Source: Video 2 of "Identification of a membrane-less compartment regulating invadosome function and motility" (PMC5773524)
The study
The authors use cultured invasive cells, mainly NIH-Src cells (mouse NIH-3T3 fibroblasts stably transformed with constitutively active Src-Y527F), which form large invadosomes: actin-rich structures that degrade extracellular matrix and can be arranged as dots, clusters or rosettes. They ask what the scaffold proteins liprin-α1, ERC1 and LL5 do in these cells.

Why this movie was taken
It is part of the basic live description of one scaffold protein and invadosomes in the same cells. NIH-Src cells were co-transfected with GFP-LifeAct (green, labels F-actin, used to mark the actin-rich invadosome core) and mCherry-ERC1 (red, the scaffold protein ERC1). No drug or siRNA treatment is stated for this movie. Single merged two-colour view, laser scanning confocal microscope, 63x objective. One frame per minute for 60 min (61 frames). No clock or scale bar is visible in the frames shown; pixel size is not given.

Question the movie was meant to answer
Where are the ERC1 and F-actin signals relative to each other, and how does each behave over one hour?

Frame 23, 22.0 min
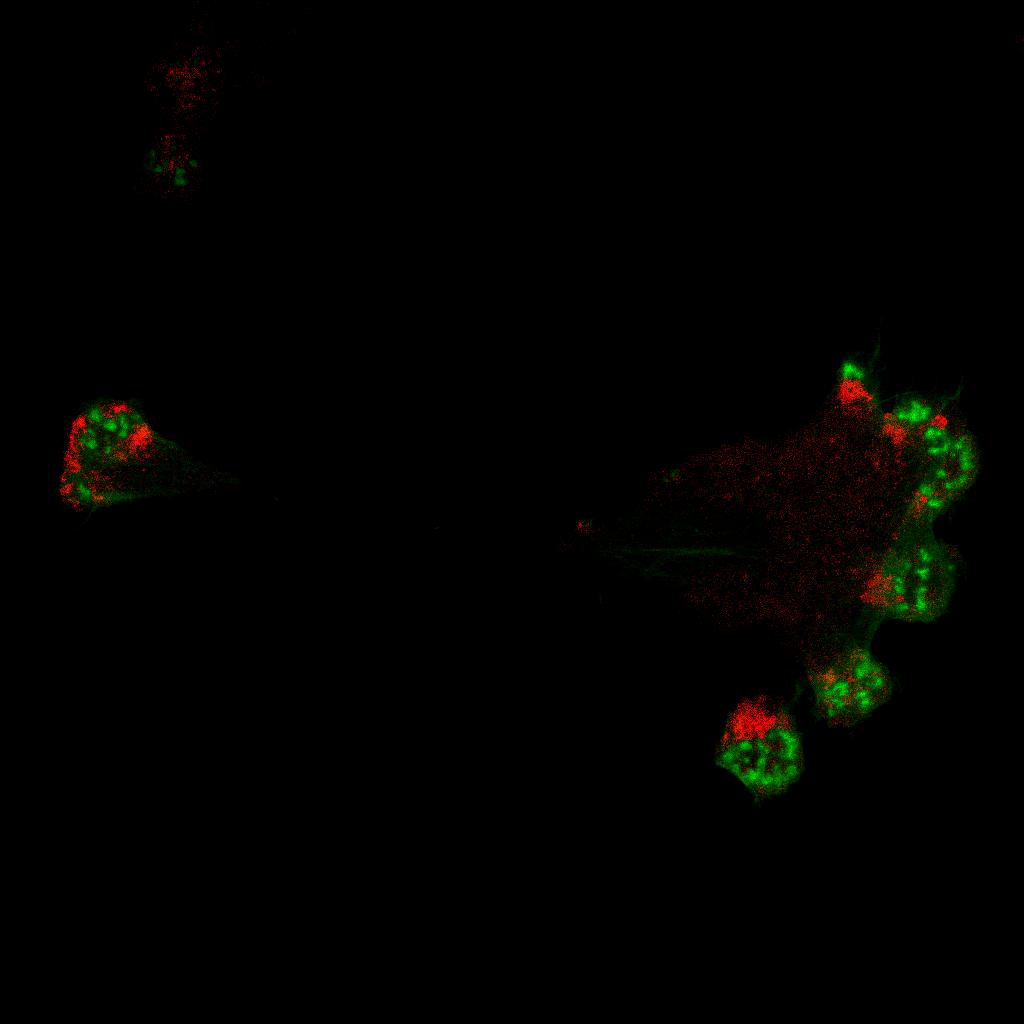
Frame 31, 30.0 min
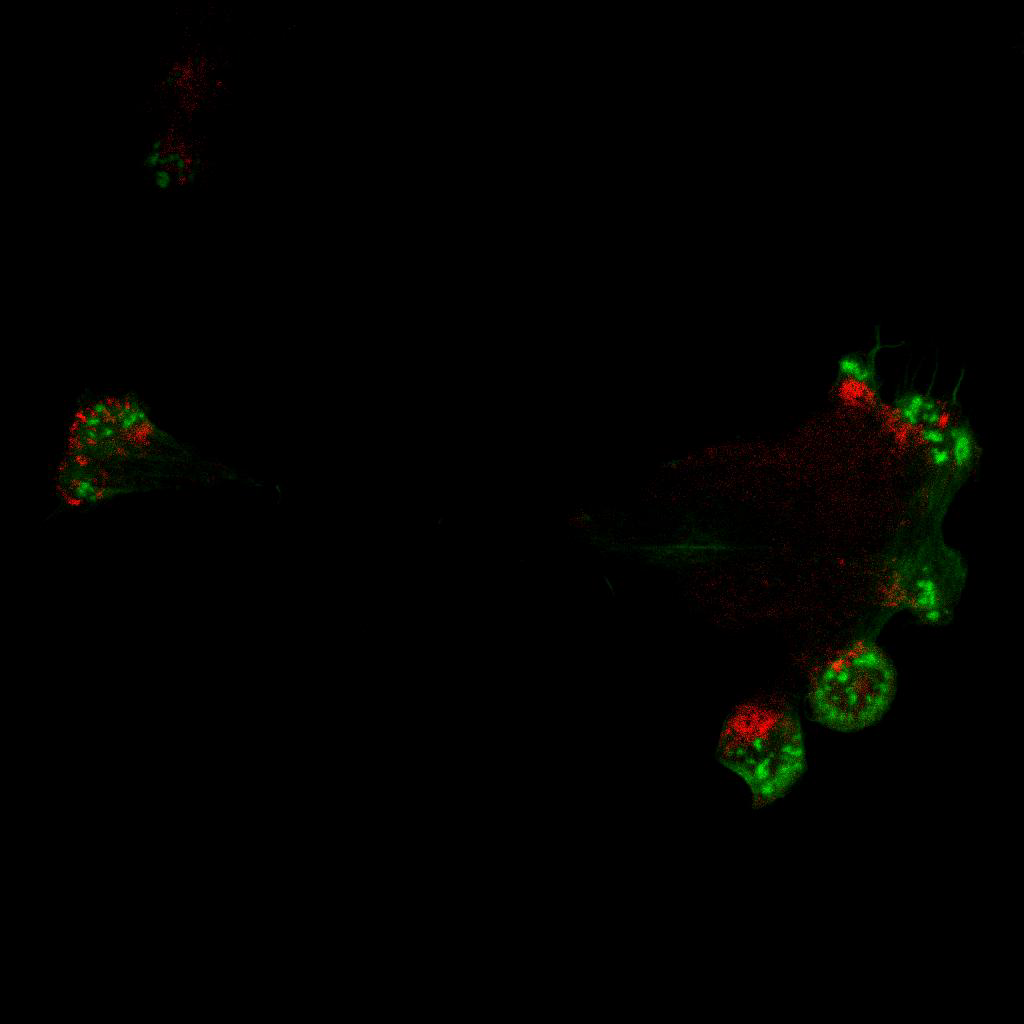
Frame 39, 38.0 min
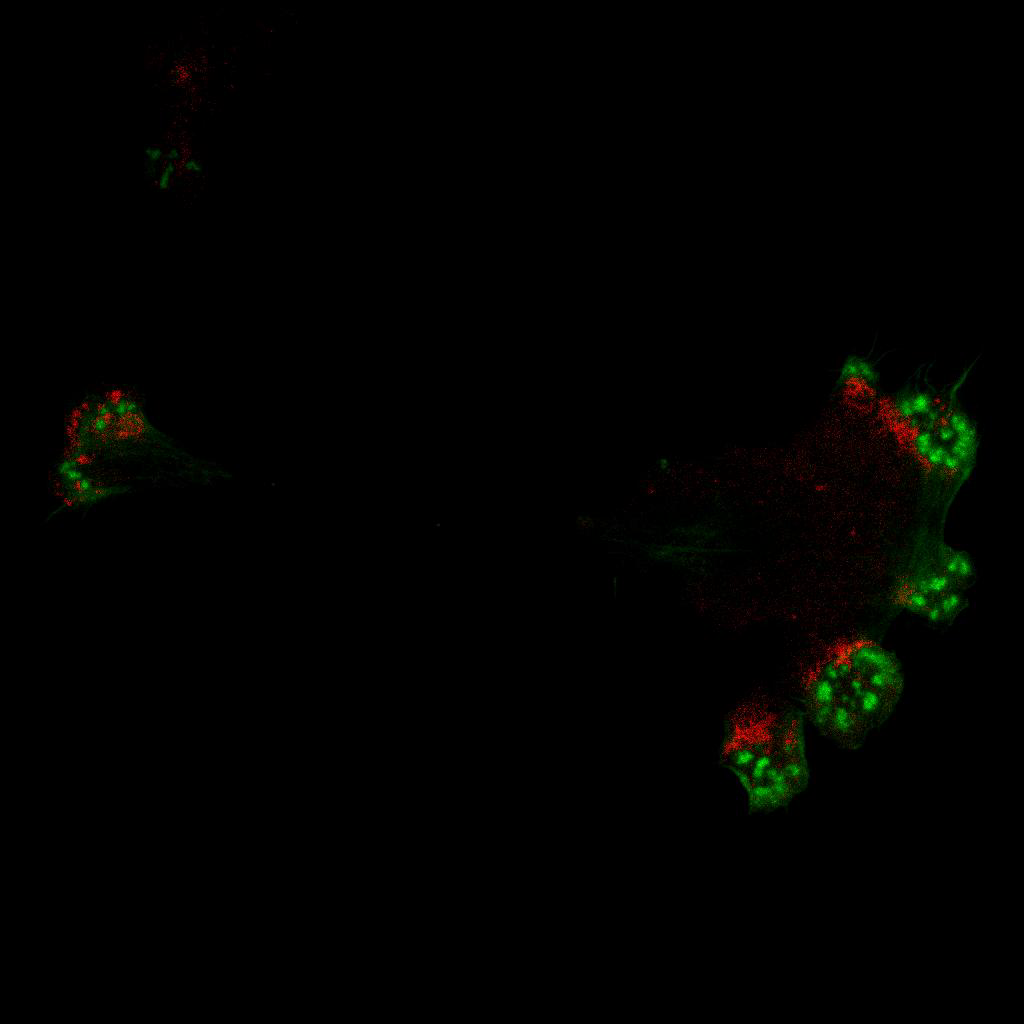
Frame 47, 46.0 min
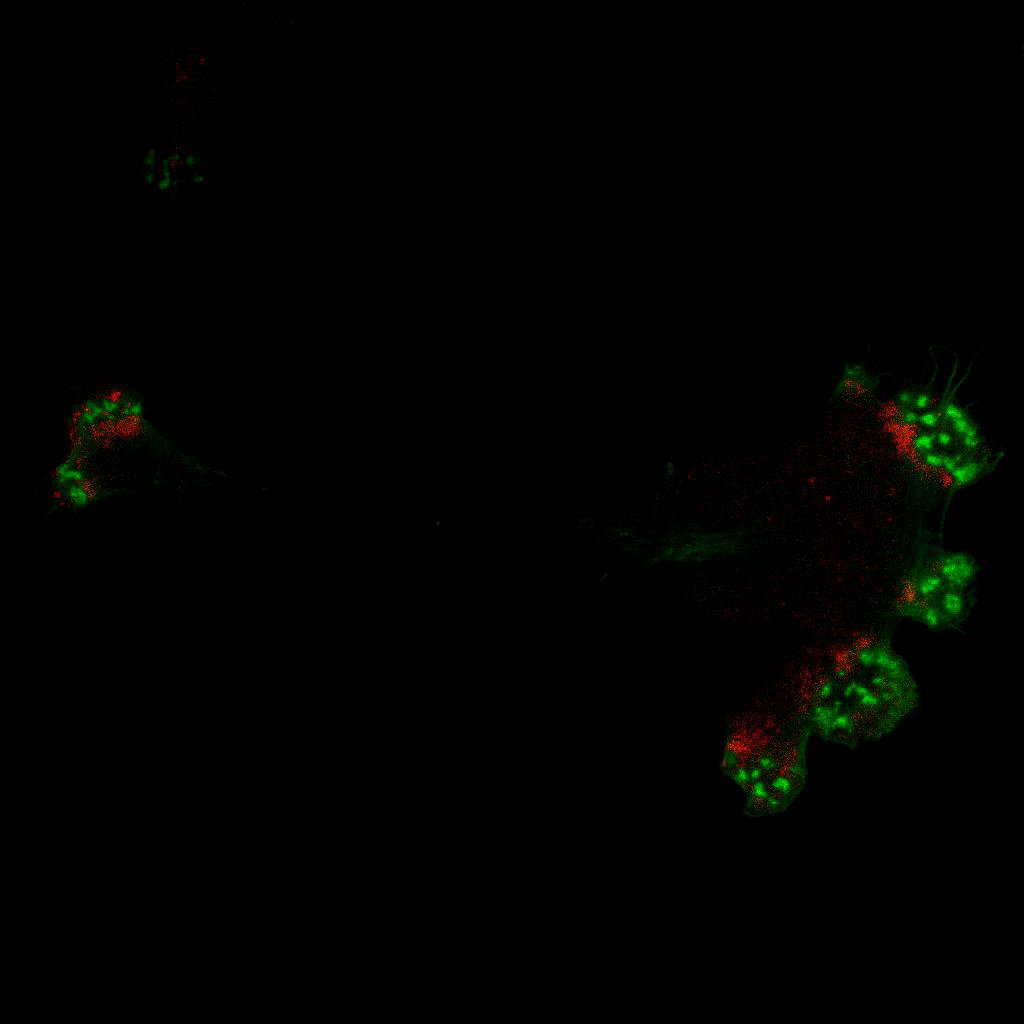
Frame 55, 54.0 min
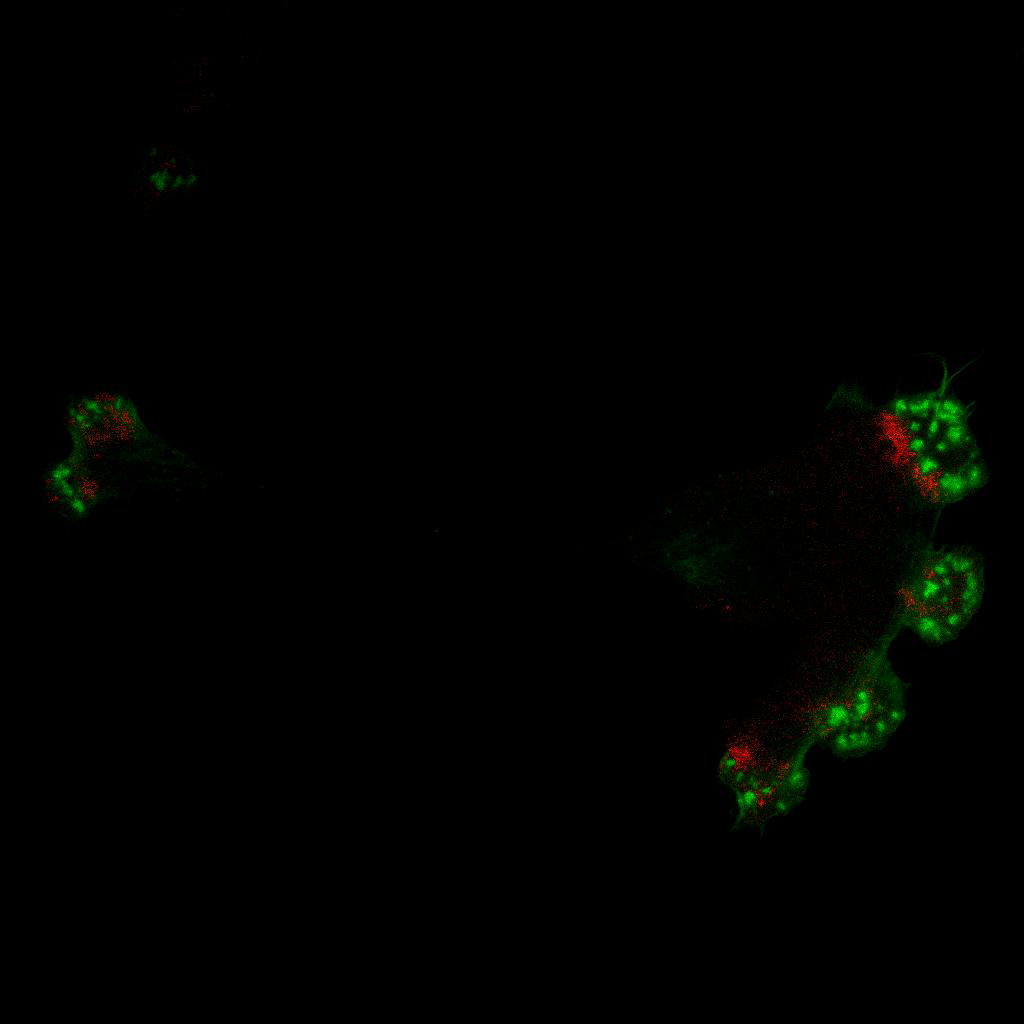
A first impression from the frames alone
ERC1 forms a continuous bridge from the dying tip to the growing lobe before the tip platform disappears. The summary proposes that lobes share an ERC1 pool but gives no route. From about 30 to 38 min the tip patch and the uppermost lobe's basal patch form a nearly continuous oblique ERC1 band. A gap opens near the tip by about 41-42 min, while the lobe end extends toward its lower flank by 44-49 min. The platform therefore appears to shift in one direction along the cortex. It could slide, or it could assemble at one end and disassemble at the other. Independent loss at the tip and gain at the lobe is the simpler alternative.

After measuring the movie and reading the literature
ERC1 patches briefly touch; no sliding seen
In one Src-transformed cell, two neighbouring patches of the scaffold protein ERC1 are joined by a dim bridge for about six minutes, but both stay in place while one fades with its own actin, so the movie shows no sliding, although passage of a small share between them cannot be excluded.

The deciding test, marking tip ERC1 and following it, cannot be run on this movie. What follows concerns one event in one overexpressing cell.

ERC1 is a scaffold that gathers beside the actin cores of invadosomes. The first reader saw the ERC1 patch behind a small, dying tip join the patch behind the neighbouring lobe and proposed that the platform shifts along the cortex.

Seen: a bridge forms, but it is dim and short. The faintest point between the patches rises from 0.08 of the weaker peak at 20-24 min to 0.35 at 33-37 min and returns to 0.08 by 41-43 min. The gap brightens while the red channel dims, so bleaching cannot create it.

Not seen: a directional shift. The kymograph has two fixed peaks, and both centroids stay in place. Line-to-line displacement is zero, whereas synthetic slides of 0.5-6 px/min, of the whole band or of the tip patch alone, are detected. Before contact the lobe's edge grows toward the tip. The lower-flank ERC1 brightens as a separate spot at 32-34 min and joins the lobe later. This meets the reader's stated refutation for bulk movement.

Likely cause, untested: the tip patch dissolves with its own invadosome. Tip actin and tip ERC1 are half gone within about a minute of each other. Over the hour, bleach-corrected ERC1 tracks local actin in 4 of 5 sites of this cell (r 0.75-0.94) but not in lobe 3 (0.08), and lobe 1 is negative before correction. Published exchange with the cytoplasm takes 40 s, so ERC1 can reach other sites without a bridge (inference).

Against this reading: during 32-36 min the tip's loss is close to the neighbouring gain, and among lobes 1-4 only the bridged lobe gains raw ERC1, by 23%. A minority flow of 20% would escape my test. Yet most later tip loss happens after the bridge weakens, with little lobe change. I give local handover about 12-15%.

Repeats: in this movie only 1 of 4 neighbour pairs bridges clearly; an earlier contrary value was my window error and is withdrawn. In Movie 1, 2 of 4 pairs become more joined in 15 min with no patch lost. Movie 3 has no ERC1 channel.

The paper shows this cell at 0, 12, 24 and 60 min, skipping the bridge, and pictures endogenous ERC1 between adjacent rosettes in Fig 1J. ERC1 droplet fusion and splitting were published later. What remains new is a timed description of one transient contact.

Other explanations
1. Bulk sliding of the whole platform (about 3%). Against: fixed centroids, zero-shift correlation with working positive controls, lobe edge growing toward the tip. For: bridge appears as the tip begins to fade.
2. Travelling front, growing at one end and shrinking at the other (about 5%). Against: the flank spot is brightening, detached, at 32-34 min, before most tip loss. For: the flank does fill in after the tip goes.
3. Local handover of a minority of ERC1 through the bridge (about 15%). For: bridge, near-balance in 32-36 min, raw gain only at the bridged lobe, minority movement undetectable. Against: the tip loses a further ~1750 raw units from 38 to 50 min, after the bridge weakens, with little lobe change (+205) and some flank gain (+523); fast cytosolic exchange makes it unnecessary; n = 1.
4. Shared cytosolic pool feeding survivors (possible contributor with any of these, about 35%, not exclusive). For: 40 s exchange. Against: unbridged lobes 2-4 do not gain in raw signal during 33-37 min; total signal is conserved only under one assumed bleaching rate, and falls raw or rises with full correction.
5. Focus, bleaching or display artefact (about 4%). Against: gap brightens while the field dims; neighbour persists when the tip is lost. Focus shift at the tip alone cannot be fully excluded in a single plane.

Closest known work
PMC5773524 (source, opened): nearest. Same cell and movie; dynamic ERC1 compartments, exchange with cytoplasm, ERC1 between adjacent rosettes in Fig 1J. Left as new: only the timed description of one transient bridge.
PMC6753080 (opened at selected passages): ERC1 platforms at MDA-MB-231 edges recover with t1/2 about 20 s; overexpressed ERC1 droplets fuse and split within seconds. Differs: cytoplasmic droplets in other cells; here patches touch for minutes without merging.
PMC5765046 (opened at selected passages): SrcY527F NIH3T3 rosettes form de novo or by fission and disassemble. Differs: actin only, no ERC1.
PMC10337942, PMC5034239 (search abstracts only, not opened): ERC1/LL5/liprin platforms at migrating edges; no patch-to-patch transfer in the text shown.

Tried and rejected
- Withdrawn: my earlier statement that lobes 1 and 2 reach 0.53-0.55 connectivity at 3 and 9 min, and the lobe 3-4 saddle values of; the search windows were misplaced. With checked windows the largest 5-min means are 0.07 (lobes 1-2), 0.00 (2-3) and 0.08 (3-4). This removes support for 'bridging is common' within this movie.
- The lobe 3-4 haze visible after 44 min stays below 0.1, so not a repeat.
- Late tip-lobe ratios in a check (10.55 at 55-59 min, its 'max' of 10.88) are division by a vanished tip peak; ignored.
- Lead-lag correlation of tip and lobe changes: 0.81 at +4 min in a 15-min window but 0.27 at best over 30 min; trending smoothed series, rejected as evidence.
- Bleach-corrected lobe gain and conservation of the sum depend on the correction; not used as proof.
- Global registration unreliable (-32 px at 60 min); local centroids used.

